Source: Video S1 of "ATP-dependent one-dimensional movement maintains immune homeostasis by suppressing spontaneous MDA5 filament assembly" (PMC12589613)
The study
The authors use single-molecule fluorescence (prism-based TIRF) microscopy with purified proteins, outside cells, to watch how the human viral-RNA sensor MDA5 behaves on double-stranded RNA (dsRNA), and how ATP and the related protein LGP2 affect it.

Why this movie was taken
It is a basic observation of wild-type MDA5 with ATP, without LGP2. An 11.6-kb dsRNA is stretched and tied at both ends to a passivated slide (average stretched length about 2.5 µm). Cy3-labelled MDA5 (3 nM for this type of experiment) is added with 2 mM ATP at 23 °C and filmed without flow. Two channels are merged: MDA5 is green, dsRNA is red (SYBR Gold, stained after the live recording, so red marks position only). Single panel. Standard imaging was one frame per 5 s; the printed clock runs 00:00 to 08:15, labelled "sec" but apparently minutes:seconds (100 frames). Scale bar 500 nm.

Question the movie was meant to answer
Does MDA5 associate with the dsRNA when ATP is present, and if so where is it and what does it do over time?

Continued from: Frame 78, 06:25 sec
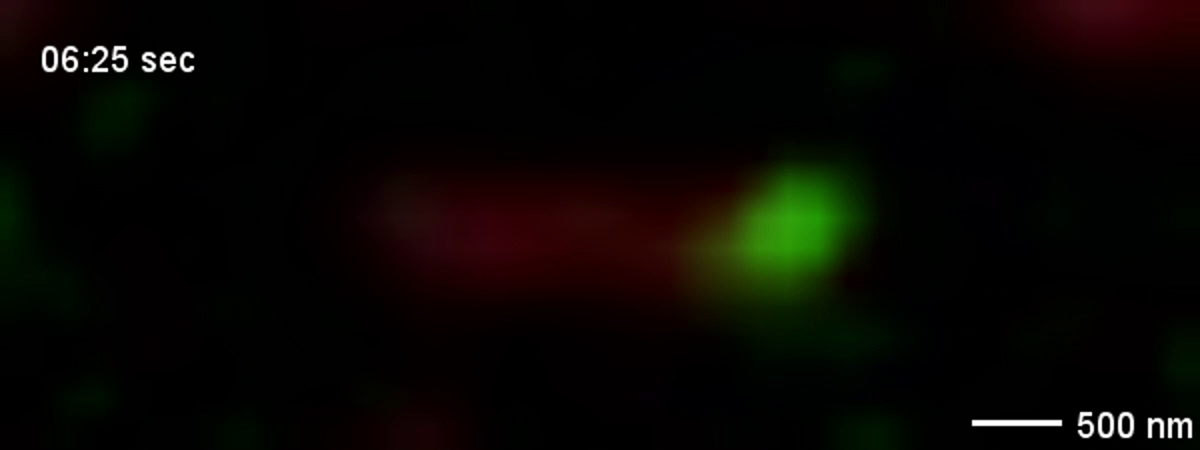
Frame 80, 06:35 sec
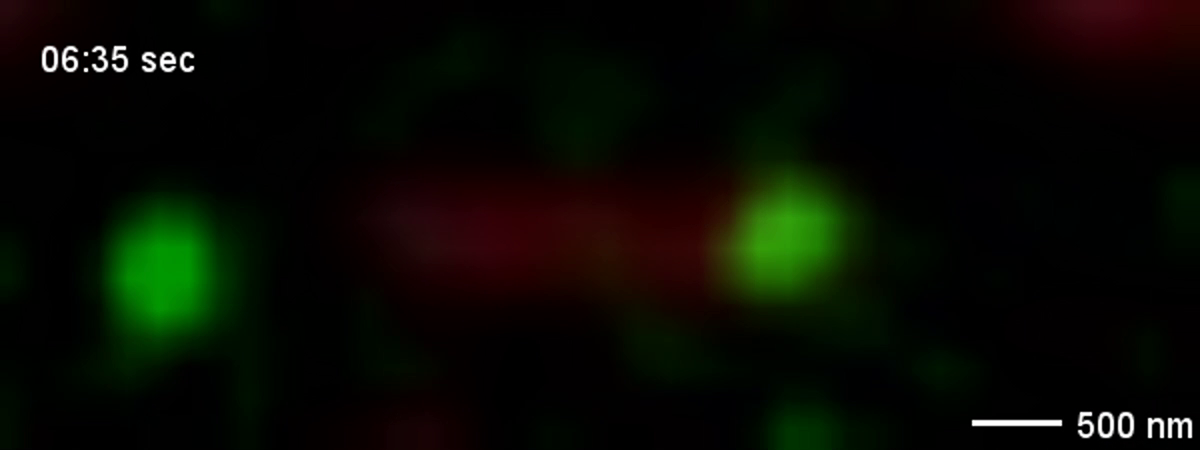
MDA5 holds its place near the end of the duplex rather than finishing the run. Its centre slips back about 20 nm by 06:35, within localization error and tether motion. The spot also rounds up, so the apparent forward shift at 06:25 came at least partly from its slanted outline. A motor pause fits, as does a block close to the tethered end, where the attachment or slide might hinder progress, and ordinary scatter around steady movement is not excluded either. Ten seconds cannot separate these, or exclude a lingering diffuser. MDA5 has not visibly fallen off or reversed, after more than 4 minutes on the RNA.

MDA5 returns at 06:35 to the slide site, about 1.2 µm beyond the opposite RNA end and unmoved since 06:20. It is about as wide as the RNA-bound spot, and both reach the top of the display range, so the RNA-bound MDA5 is compact at this resolution and need not hold many molecules, although the slide-bound one could itself be a cluster. The duplex behind shows only flicker-level Cy3, and no filament.

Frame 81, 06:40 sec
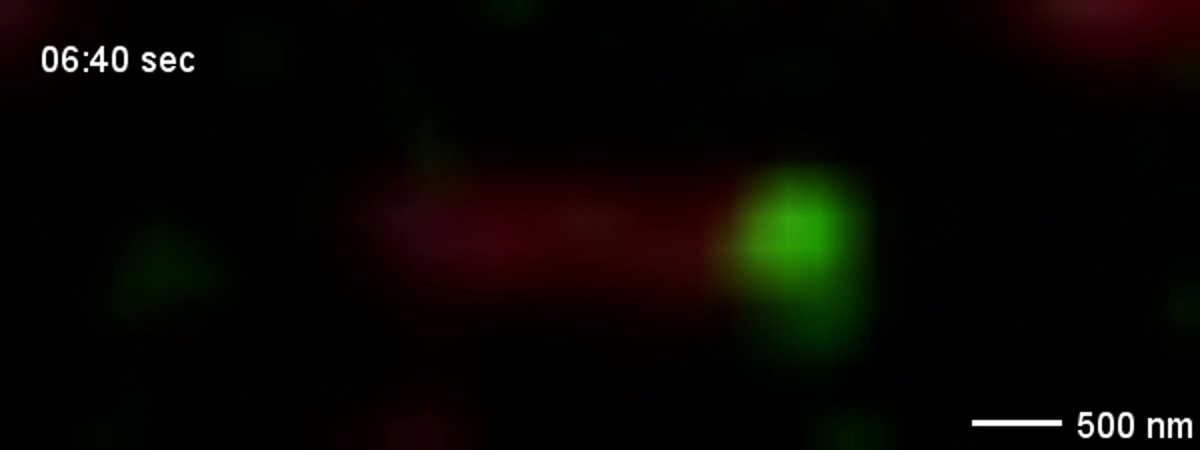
MDA5 stays on the duplex near its end and may be inching forward again. The core of its Cy3 signal sits roughly 60–80 nm closer to the RNA end than at 06:35, up to twice the localization error. This regains the ground lost at 06:30, so it fits a motor that paused rather than one permanently blocked, but one 5 s step cannot show that movement has resumed.

The signal also gains a dim lobe reaching about 0.4 µm to one side of the track. Translocation or filament growth along the RNA would not point that way. So close to the anchored end the tether should have little room to swing, so a second MDA5 briefly touching the slide or RNA end is somewhat likelier than tether motion. The core itself is about as bright as before, so no subunit loss shows.

The slide-bound MDA5 beyond the opposite end has dropped to a faint residue within one step, through release, blinking or bleaching. The RNA-bound MDA5 has now lasted about 260 s, far longer than these slide contacts.

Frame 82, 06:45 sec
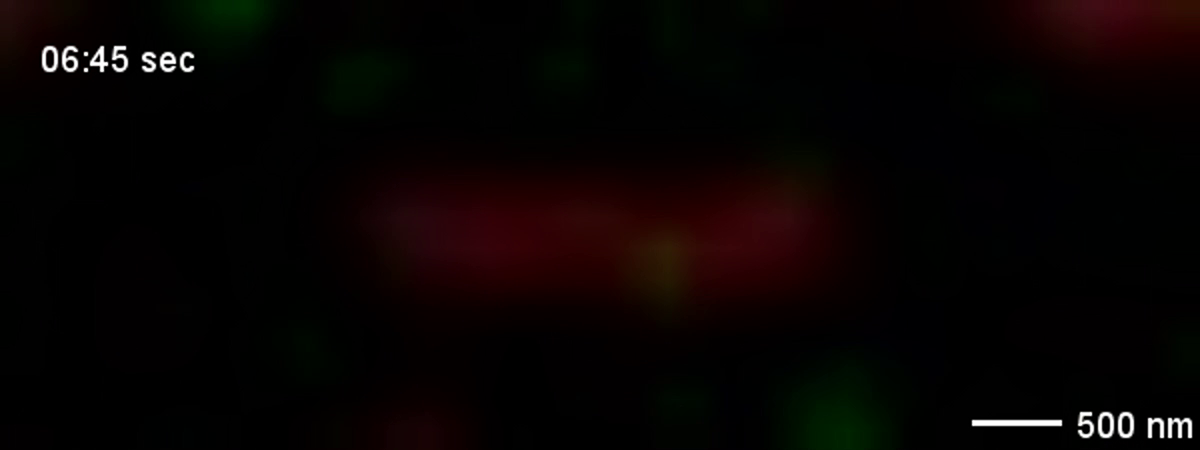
MDA5 disappears from the duplex within one 5 s step, after about 260 s bound and roughly 1.2 µm (over 5 kb) of mostly one-way travel. The Cy3 signal was bright near the RNA end at 06:40 and only background remains there now. Loss so close to the end fits a translocating MDA5 that runs out of duplex, or stalls at the tether, and lets go, perhaps helped by ATP hydrolysis. Bleaching or blinking would look the same, and one event cannot link release to the end.

The abrupt loss, without a lasting dimmer stage, favours a single molecule or a cluster leaving together over subunits peeling off one by one. The RNA did not snap, because the later stain still shows the full tether.

The side lobe at 06:40 may have been MDA5 already detaching. The faint patch about 1 µm away was weakly present before, so it is poor evidence of recapture. Weak mid-duplex Cy3 is flicker-level, and no filament remains behind.

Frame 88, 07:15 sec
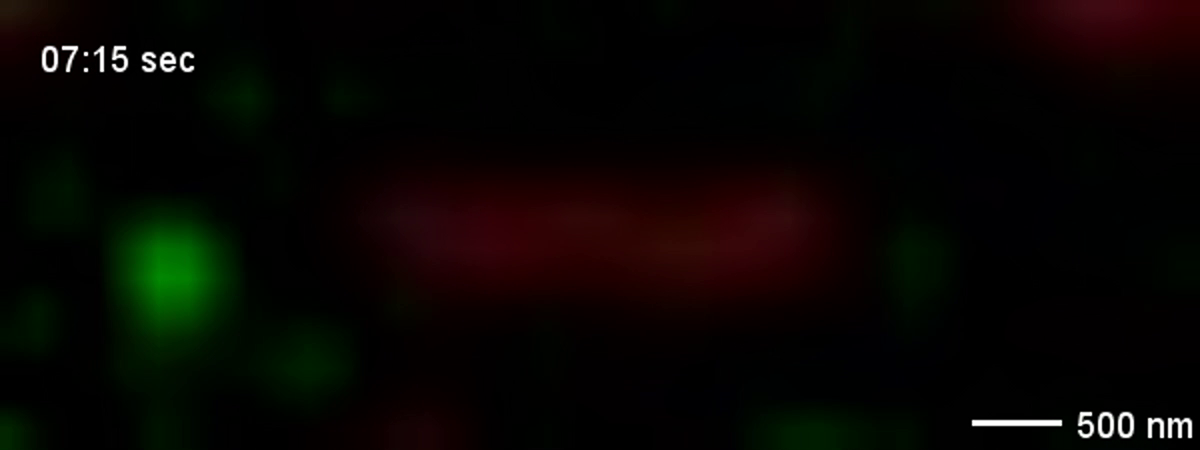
MDA5 does not reload onto the duplex in the 30 s after the bound spot was lost. The track stays bare apart from weak Cy3 signal near one end at 06:50, fading by 06:55, and along the body at 07:05, none clearly above flicker. Earlier dips in the bound signal recovered within about 10 s, so a short blink is now a less likely cause of the loss. Release and permanent bleaching still look alike, because a bleached MDA5 could remain on the RNA unseen.

A bright MDA5 appears in one step at 07:15, over 1 µm beyond one RNA end, at the slide site that MDA5 has visited since the first minute. It lies within about 40 nm of its 06:35 position there. Labelled protein is therefore still arriving, and the bare track is not explained by exhausted MDA5 or failed detection. The RNA also took more than 2 min to gain its first lasting MDA5, so at 3 nM productive loading is probably just rare. The passage of the first MDA5 left no detectable filament that might recruit others.

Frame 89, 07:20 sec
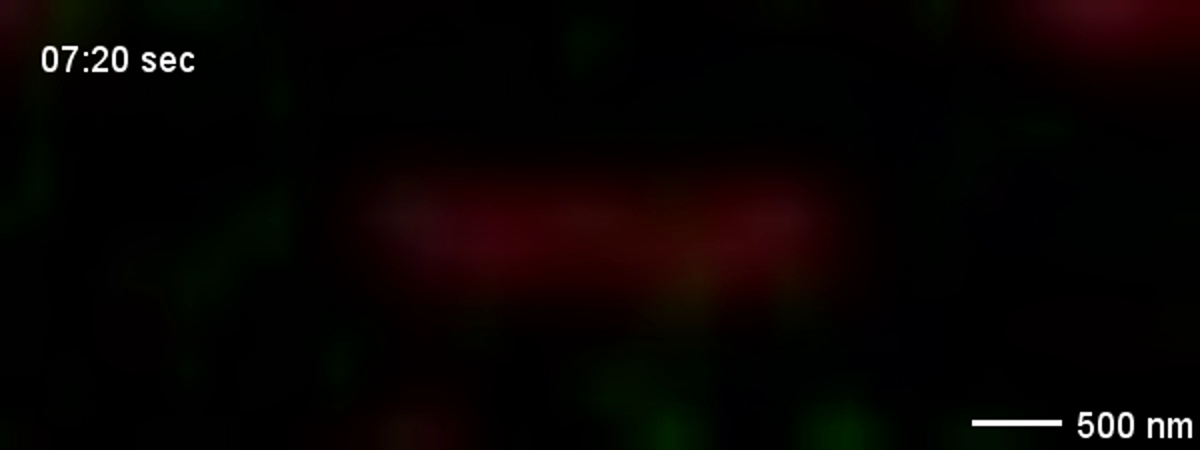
MDA5 leaves the slide as abruptly as it came: the bright Cy3-MDA5 about 1 µm beyond one RNA end at 07:15 is gone by 07:20, leaving only background. It was caught in a single frame, so it stayed no more than about 10 s. A brief, weak contact with the passivated surface fits best, although blinking or bleaching would look the same. Against visits this short, the roughly 260 s that the earlier MDA5 spent on the duplex again points to a specific hold on dsRNA rather than general stickiness.

The lost MDA5 was not recaptured by this RNA, as far as the 5 s sampling can show. The duplex remains essentially bare 35 s after the first MDA5 disappeared. Weak Cy3 along one flank of the track, and fainter patches about 1 µm to its side, are no stronger than the usual flicker, so neither reloading nor filament seeding is seen.

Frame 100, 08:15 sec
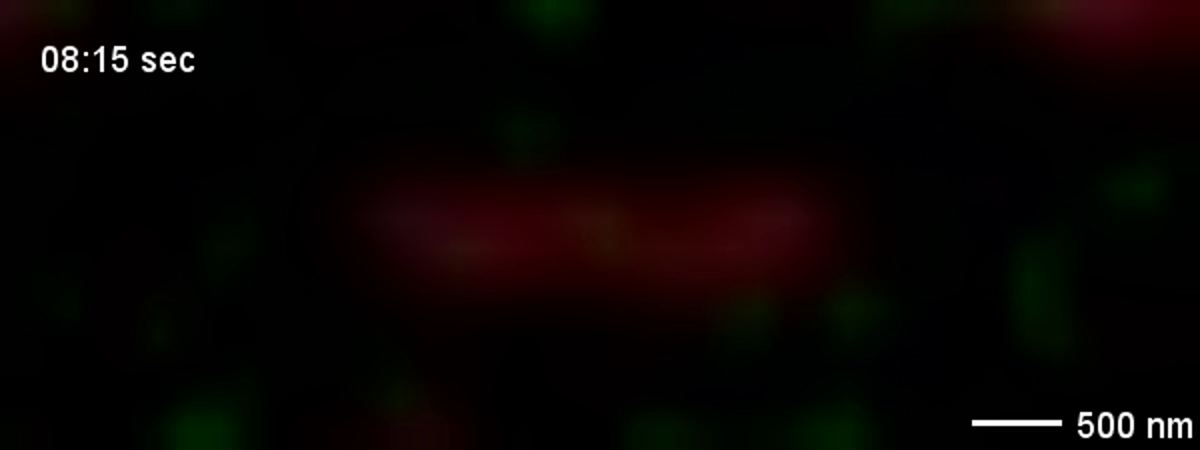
MDA5 makes one more close approach but does not reload, so the recording ends with the duplex essentially bare, 90 s after the bound MDA5 was lost. At 07:35 the slide site is occupied again, and at 07:40 it is empty while a bright Cy3-MDA5 spot appears about 1 µm away, beside one RNA end. That spot is gone by 07:45, so the visit lasted under 10 s. Its centre lies roughly 0.2–0.3 µm beyond the tip and slightly off the track's axis, which fits a chance slide contact better than end binding, though a brief touch of the anchored end is possible, including by MDA5 released from the slide site. It did not move inward. The slide site fills once more at 08:10. Weak mid-duplex Cy3 at 07:55 and 08:15 is close to flicker level.

Over the whole movie, MDA5 associated lastingly with this dsRNA once: it was first seen mid-duplex, then travelled one way at about 4.6 nm/s (20 bp/s), staying within about 30 nm of a straight line in time apart from a slow stretch near 03:20–03:50. Random steps of the same size would rarely add up to 1.2 µm, and the slide site shifted by less than 0.1 µm. That supports ATP-driven translocation without LGP2, but proof needs many molecules and a no-ATP control. Rare loading at 3 nM would explain the bare ending, and LGP2 might plausibly assist that step, which this movie cannot test.

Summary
MDA5 wraps the dsRNA stem as a ring and hydrolyses ATP; other work links hydrolysis to release and to movement along the duplex. Here, 3 nM Cy3-MDA5 with ATP and no LGP2 met one tethered dsRNA. For over two minutes the RNA gained no lasting MDA5, only possible brief touches near its ends (about 00:10 and 01:25). By 02:20 MDA5 sat near mid-duplex, consistent with internal loading. It then travelled one way, past 03:25 and 05:30 and close to one end by 06:40, covering about 1.2 µm (roughly 5.5 kb) at about 4.6 nm/s (20 bp/s), with only small backsteps. MDA5 repeatedly lodged at one place on the slide, from 00:50 to 08:10, which shifted by less than 0.1 µm, so stage drift does not explain the run. This favours ATP-driven translocation over free diffusion. MDA5 stayed compact and left no visible filament; dim signals behind it, as at 04:25 and 05:40, did not last. At 06:45, after about 260 s, its signal vanished in one step, through release or bleaching. MDA5 kept visiting the slide, but the duplex gained no lasting MDA5 before 08:15.

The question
Partly answered. For this RNA, MDA5 does associate with dsRNA when ATP is present: it is absent at 00:00, on the duplex body at 02:20–02:30, and held until 06:40. It loads near the middle, moves toward one end (compare 03:25, 05:30 and 06:40) and is gone at 06:45; the RNA is still bare at 08:15. Lasting association is therefore possible without LGP2, but happened only once here. The movie cannot show that ATP drives the motion, how many MDA5 molecules moved, or whether MDA5 fell off or bleached. Those need no-ATP and ATPase-dead controls, many molecules and bleaching controls.

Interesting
1. MDA5 moves at a nearly constant speed for over four minutes, staying within about 30 nm of a straight line in time, and random steps of the same size would rarely reach so far. Confidence is high that the motion is directed. Pauses are less sure: only the slow stretch at about 03:20–03:50 stands out, and shorter stalls such as 06:25–06:35 do not clearly exceed the scatter. Faster imaging and ATP titration would test both.

2. MDA5's signal disappears within about 0.2 µm of the RNA end, in one step. It may run off or stall at the anchor and then release, as a single molecule or a cluster. Before that it wobbled less and brightened, as expected for protein nearing an anchored end. Confidence in the cause of loss is low from one event. Comparing lifetimes at different laser powers, changing RNA length or end attachment, and calibrating bleaching steps would help.

3. MDA5 travels far without seeding a visible filament. At 3 nM, translocation and filament assembly may be separable activities, with nucleation limiting; other work at higher MDA5 concentrations finds slow nucleation before cooperative filament growth (PMC13036495). Confidence is moderate that no large filament formed, but low on the reason; small oligomers are unresolved. Raising MDA5 concentration, adding LGP2, and using filament-interface mutants with subunit counting would test it.

